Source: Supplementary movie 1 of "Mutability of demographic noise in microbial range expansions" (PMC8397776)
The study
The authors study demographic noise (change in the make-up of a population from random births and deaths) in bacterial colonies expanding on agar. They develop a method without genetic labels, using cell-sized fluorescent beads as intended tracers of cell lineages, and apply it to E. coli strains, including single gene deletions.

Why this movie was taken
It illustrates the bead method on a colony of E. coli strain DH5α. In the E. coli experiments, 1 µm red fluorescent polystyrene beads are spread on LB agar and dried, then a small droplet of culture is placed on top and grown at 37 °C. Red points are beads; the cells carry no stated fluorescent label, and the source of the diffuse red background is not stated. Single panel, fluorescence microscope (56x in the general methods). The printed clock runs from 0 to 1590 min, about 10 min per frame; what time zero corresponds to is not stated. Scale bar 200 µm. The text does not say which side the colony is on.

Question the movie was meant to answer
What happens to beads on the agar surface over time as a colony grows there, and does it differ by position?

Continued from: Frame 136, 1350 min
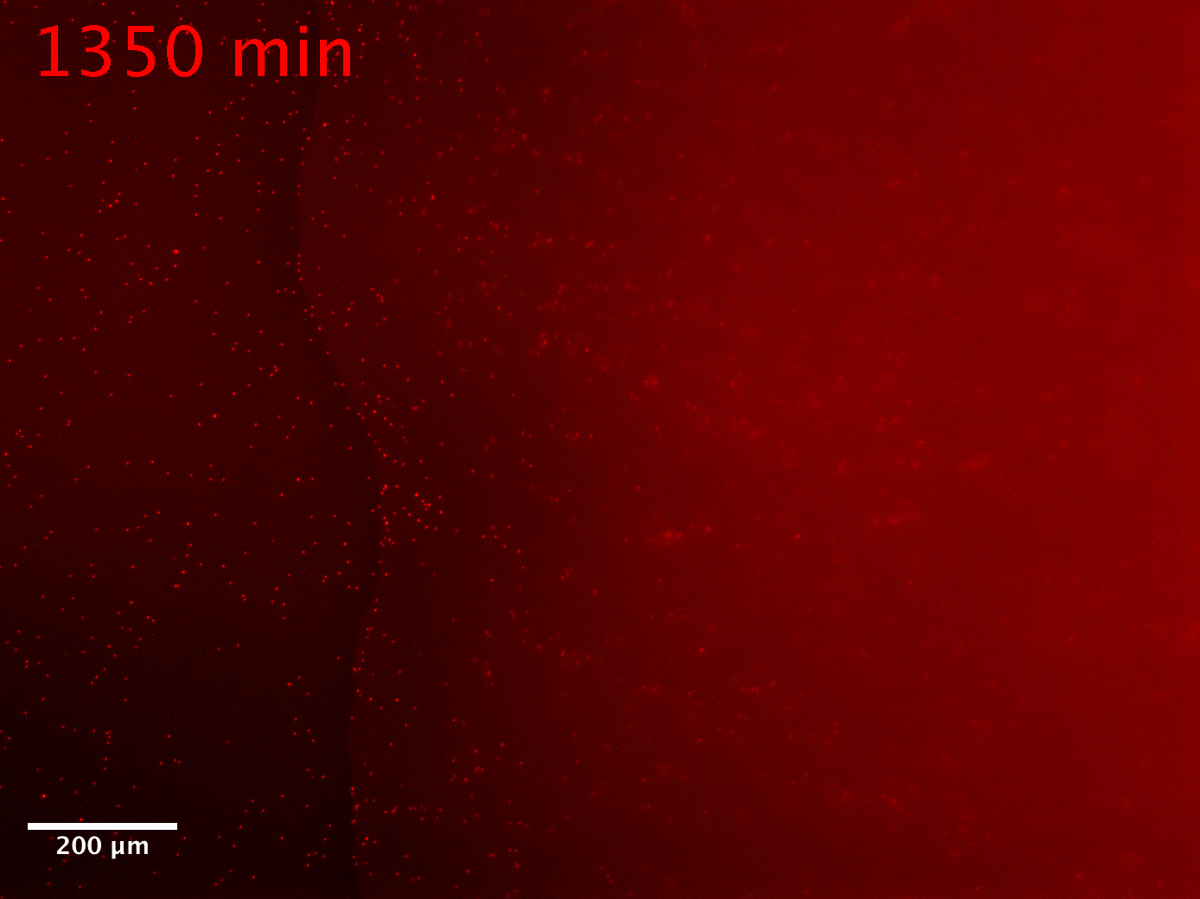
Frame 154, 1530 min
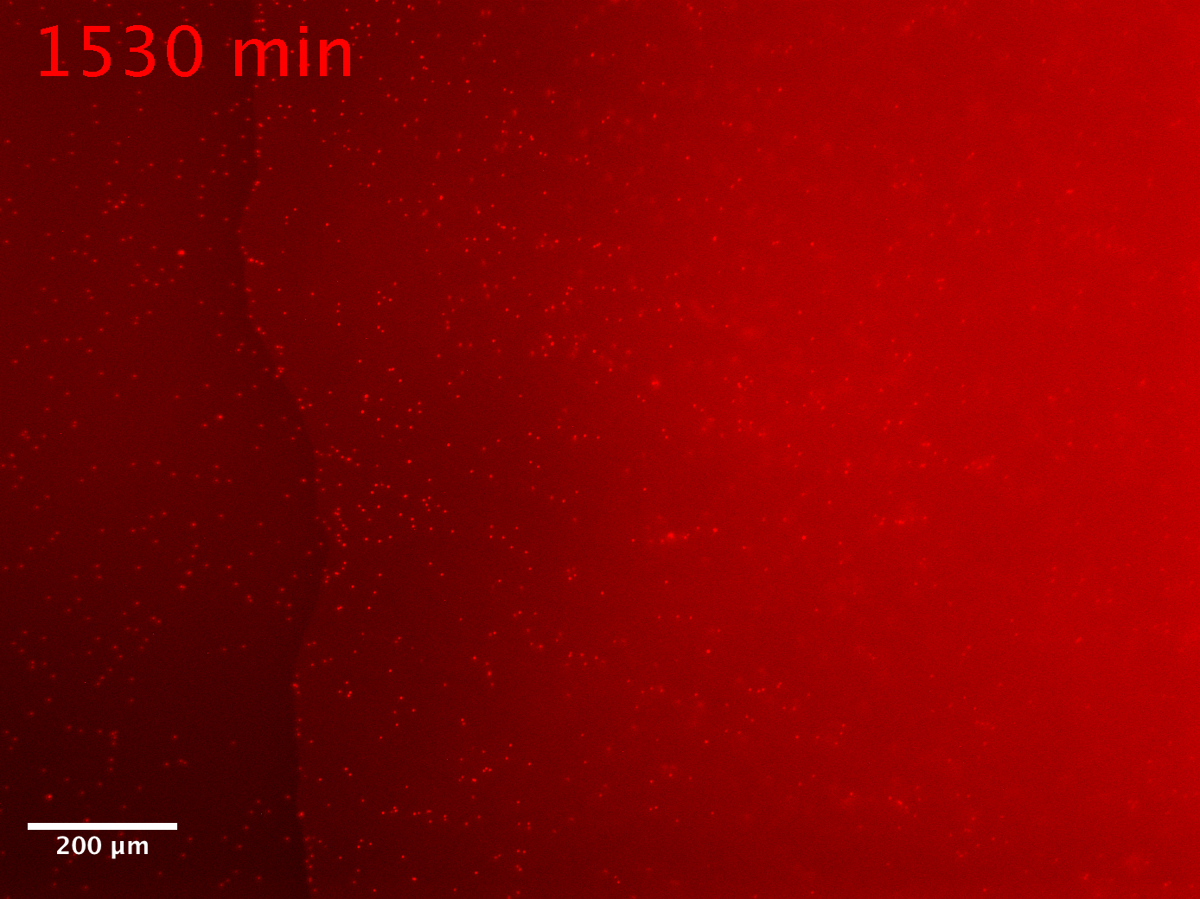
The colony's edge cells keep the front advancing fairly evenly, by about 80–90 µm in 180 min relative to still agar beads at the bulge tip, bay and lower flank (roughly 0.45 µm/min). The reduced pace has therefore settled. The bulge keeps its lead, while the bay becomes slightly shallower still.

The bulge rim, sparse at 1350 min, has picked up a few beads from the agar and carries a thin file again, though far fewer beads than earlier in the movie. This turnover limits how far rim beads can stand for lineages, because resident cells are not replaced from outside. In the bay, the trailing cluster splits: its inner beads stay put while an outer group, probably including newly collected beads, remains near the edge.

At 1530 min alone the focal plane jumps, so many colony beads sharpen while agar beads blur. The two sets evidently focus at different heights, as expected if colony beads are lifted, although refraction through the colony could contribute. Focus was last reset onto the agar at 1420 min; there, as at each earlier reset, beads at fixed places inside were blurrier than the time before. That series points to thickening that continues behind the rim.

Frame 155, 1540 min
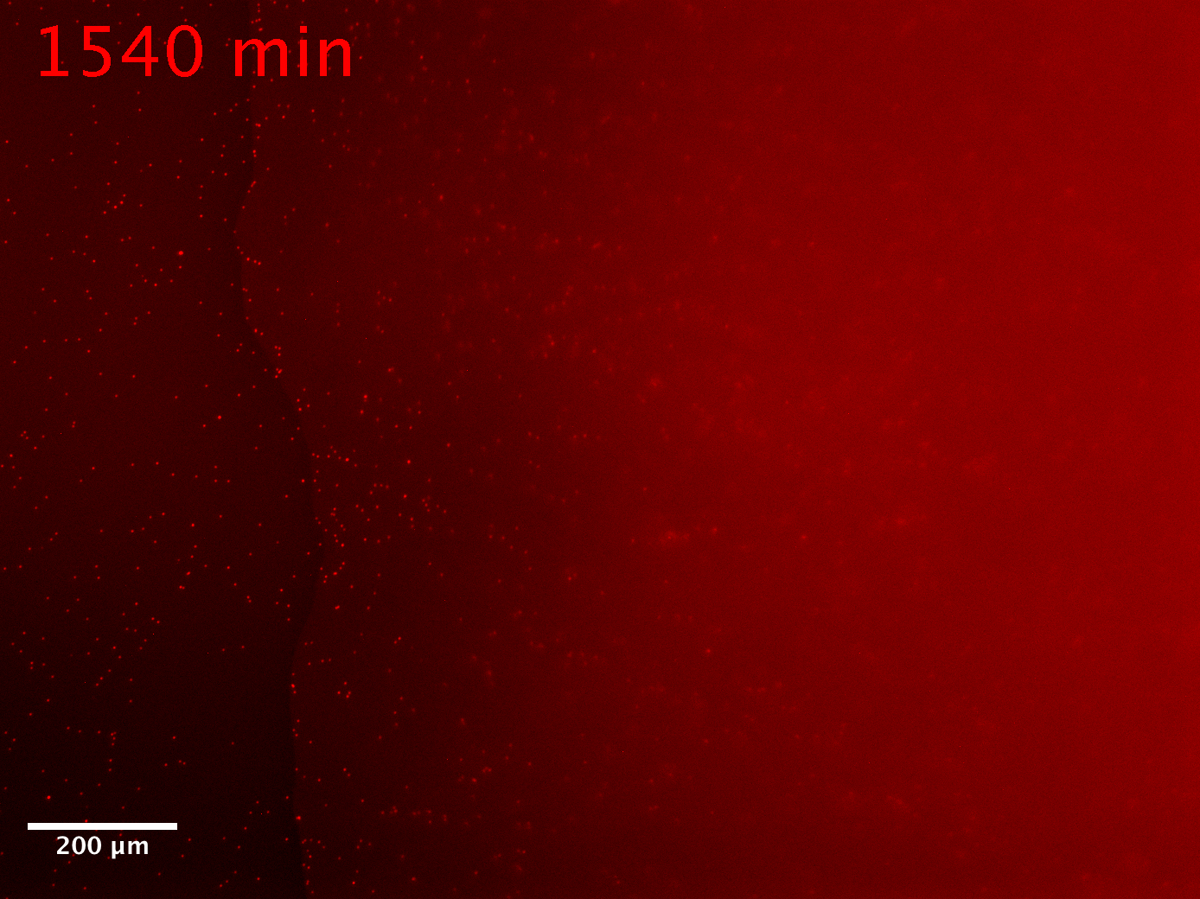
The colony's edge cells keep inching the front outward, by only about 3–6 µm in ten minutes relative to still agar beads. That fits the settled pace of roughly 0.45 µm/min, and no bead visibly changes its place in the growing layer. Beads deep inside stay at the same positions, so the cells there still exert no measurable sideways push.

The focal plane returns to the agar, which makes the colony's depth profile easier to read. Agar beads sharpen, beads at the rim and in the bay's trailing cluster stay fairly crisp, and those further in blur progressively. Beads therefore appear to focus higher with distance from the edge, as expected if the colony is thin at its margin and thicker inside, lifting at least some beads. Refraction through thicker colony could mimic this, and a reversible focus change cannot show thickening over this interval. The dimming spans the whole field and says nothing about the cells.

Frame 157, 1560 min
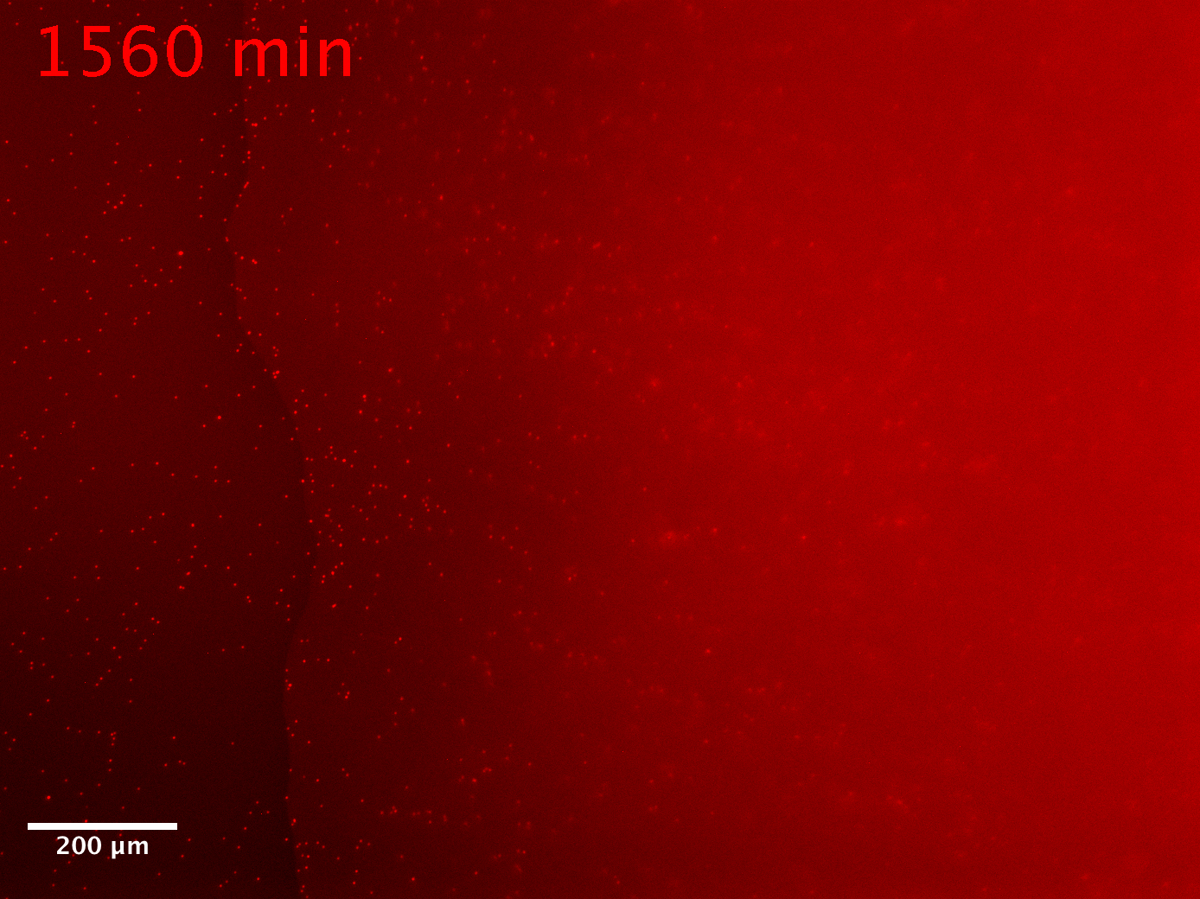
The colony's edge cells keep dividing and pushing the front forward at about the settled pace. Measured against still agar beads, the rim gains roughly 6–10 µm in 20 min at the bulge tip, bay and lower flank (0.3–0.5 µm/min), spread over both ten-minute steps. That is only a few cell lengths, so the uneven outline is simply carried forward.

Even this short step shows how push fades with depth. The pair of beads at the lower rim travels about 6 µm outward, while the bay's trailing cluster gains only about 2–4 µm and deep beads do not move. The trailing cluster therefore sits in slowing cells and continues to lose ground. In the bay, the rim closes on an agar bead that stays still until contact, a small example of the newcomers that enter the front set of beads but have no counterpart among resident cell lineages.

The brightening at 1560 min spans agar and colony alike, so it is not cell growth.

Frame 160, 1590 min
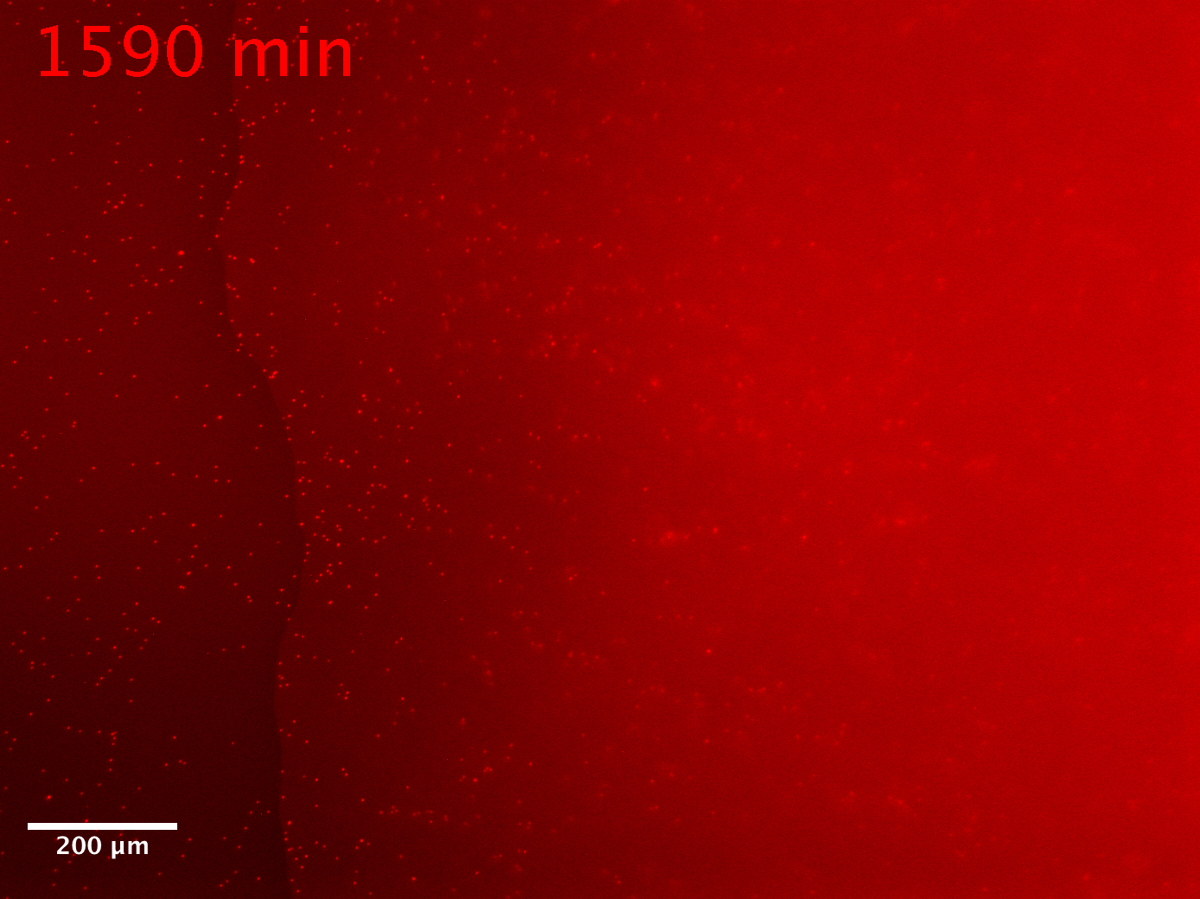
The colony's edge cells are still dividing and pushing at the last frame. Relative to still agar beads, the rim gains roughly 10–15 µm in 30 min at the bulge tip, bay and lower flank (0.3–0.5 µm/min), so its advance has slowed since the start but not stopped.

The push remains confined to the rim. Beads at the bulge tip and the lower rim pair move about 8–10 µm with the edge, while most of the bay's trailing cluster gains only a few micrometres and deep beads stay fixed. In the bay the rim appears to reach one agar bead, while others just ahead remain still until contact.

Across the movie, bead fate therefore depends on position: waiting on agar, travelling at the edge, or being stranded behind it. Falling out of the growing layer probably mirrors lineage loss, but recruitment from agar does not, nor does the way close neighbours at the same distance from the rim often part.

Colony and agar brighten together in this last step, but beneath such flicker the interior has risen steadily, from darker than the agar at the start to much brighter now. With the beads there immobile, cells are probably piling up vertically or accumulating autofluorescence.

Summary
The E. coli colony expands because cells near its rim grow on the LB below and push the edge onto fresh agar. Cells further inside add little sideways push; in other E. coli colonies they stand up and grow upward instead (PMC6411370, PMC12106844). The front advances about 0.83–0.88 mm in 1590 min, slowing from roughly 0.65–0.7 µm/min before 360 min to 0.4–0.5 µm/min after 1150 min. The centre slows first and the upper sector last. Agar drying or nutrients running down could explain this, though radial spread of E. coli on glucose agar is reported not to be nutrient-limited for about two days (PMC12106844).

The rim is nearly straight at 360 min. By 930 min it has an upper bulge and a central bay. The bulge extends its lead until about 1150 min and then holds it, while the bay becomes shallower again.

Agar beads wait until the rim reaches them. The rim then carries them, often in single file, but many lag and stop: of beads swept up before about 1000 min and followed for hours, half travel less than about 65 µm and a quarter more than about 170 µm. A row behind the bulge and a clump between bulge and bay, both left inside by 930 min, hold nearly the same positions at 1350 and 1590 min. Average speed falls smoothly with distance behind the rim, as expected if lineages are lost from the growing layer. Yet about a quarter to a third of close neighbours at the same distance differ more than twofold in speed, so distance alone does not decide a bead's fate.

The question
The movie answers clearly that bead fate depends on position. Ahead of the colony, beads stay still apart from shifts of the whole field (0–1590 min). At the rim they travel outward, shown by the files at 360 and 930 min. Typical speed is about halved 40–60 µm behind it and nearly zero beyond 100–150 µm, so groups spread into inward-trailing rows and stop. The bay's cluster shows this at 1350 and 1590 min, and deep beads remain fixed.

The movie answers only partly whether beads trace lineages. Cells are not visible individually, and the rim collects new beads from the agar, whereas resident lineages gain no newcomers. Whether a bead sits under, among or above the cells cannot be seen.

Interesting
The colony starts darker than the agar and ends much brighter. Uniform flicker hides this, but the difference between deep colony and agar rises steadily and reverses at about 300 min, with a step at the rim by 560 min. The rise within 200–300 µm of the rim levels off by about 860 min, while deeper regions keep brightening. That is what a travelling edge profile with a thickening interior would give, although autofluorescence or scattering could contribute. Bead-free colonies, emission spectra and height measurements would test it.

The inner beads blur in steps, at 150, 330, 480, 640, 830, 1020, 1210 and 1420 min, each time focus is reset onto the agar. The steps are not growth, but from one reset to the next, with agar beads equally sharp, fixed beads inside become blurrier, which independently suggests thickening. Refraction is the main alternative; vertical stacks would decide.

The bay forms mainly between 560 and 700 min, where the front slows while the bulge keeps its early pace, then roughly halves in depth after 1150 min. A temporary local brake, such as wetness, nutrients or dense beads, would fit, but the cause is unknown. Replicates with different bead densities and agar dryness would help.

Beads at the bulge rim fall from about 26 at 560 min to 8 at 1350 min and recover only to about 11–13. Beads may thus leave the edge faster than cells do. Close neighbours also separate, perhaps through adhesion to the agar or height in the colony. Tracking beads and sparsely labelled cells together would show which losses are shared.

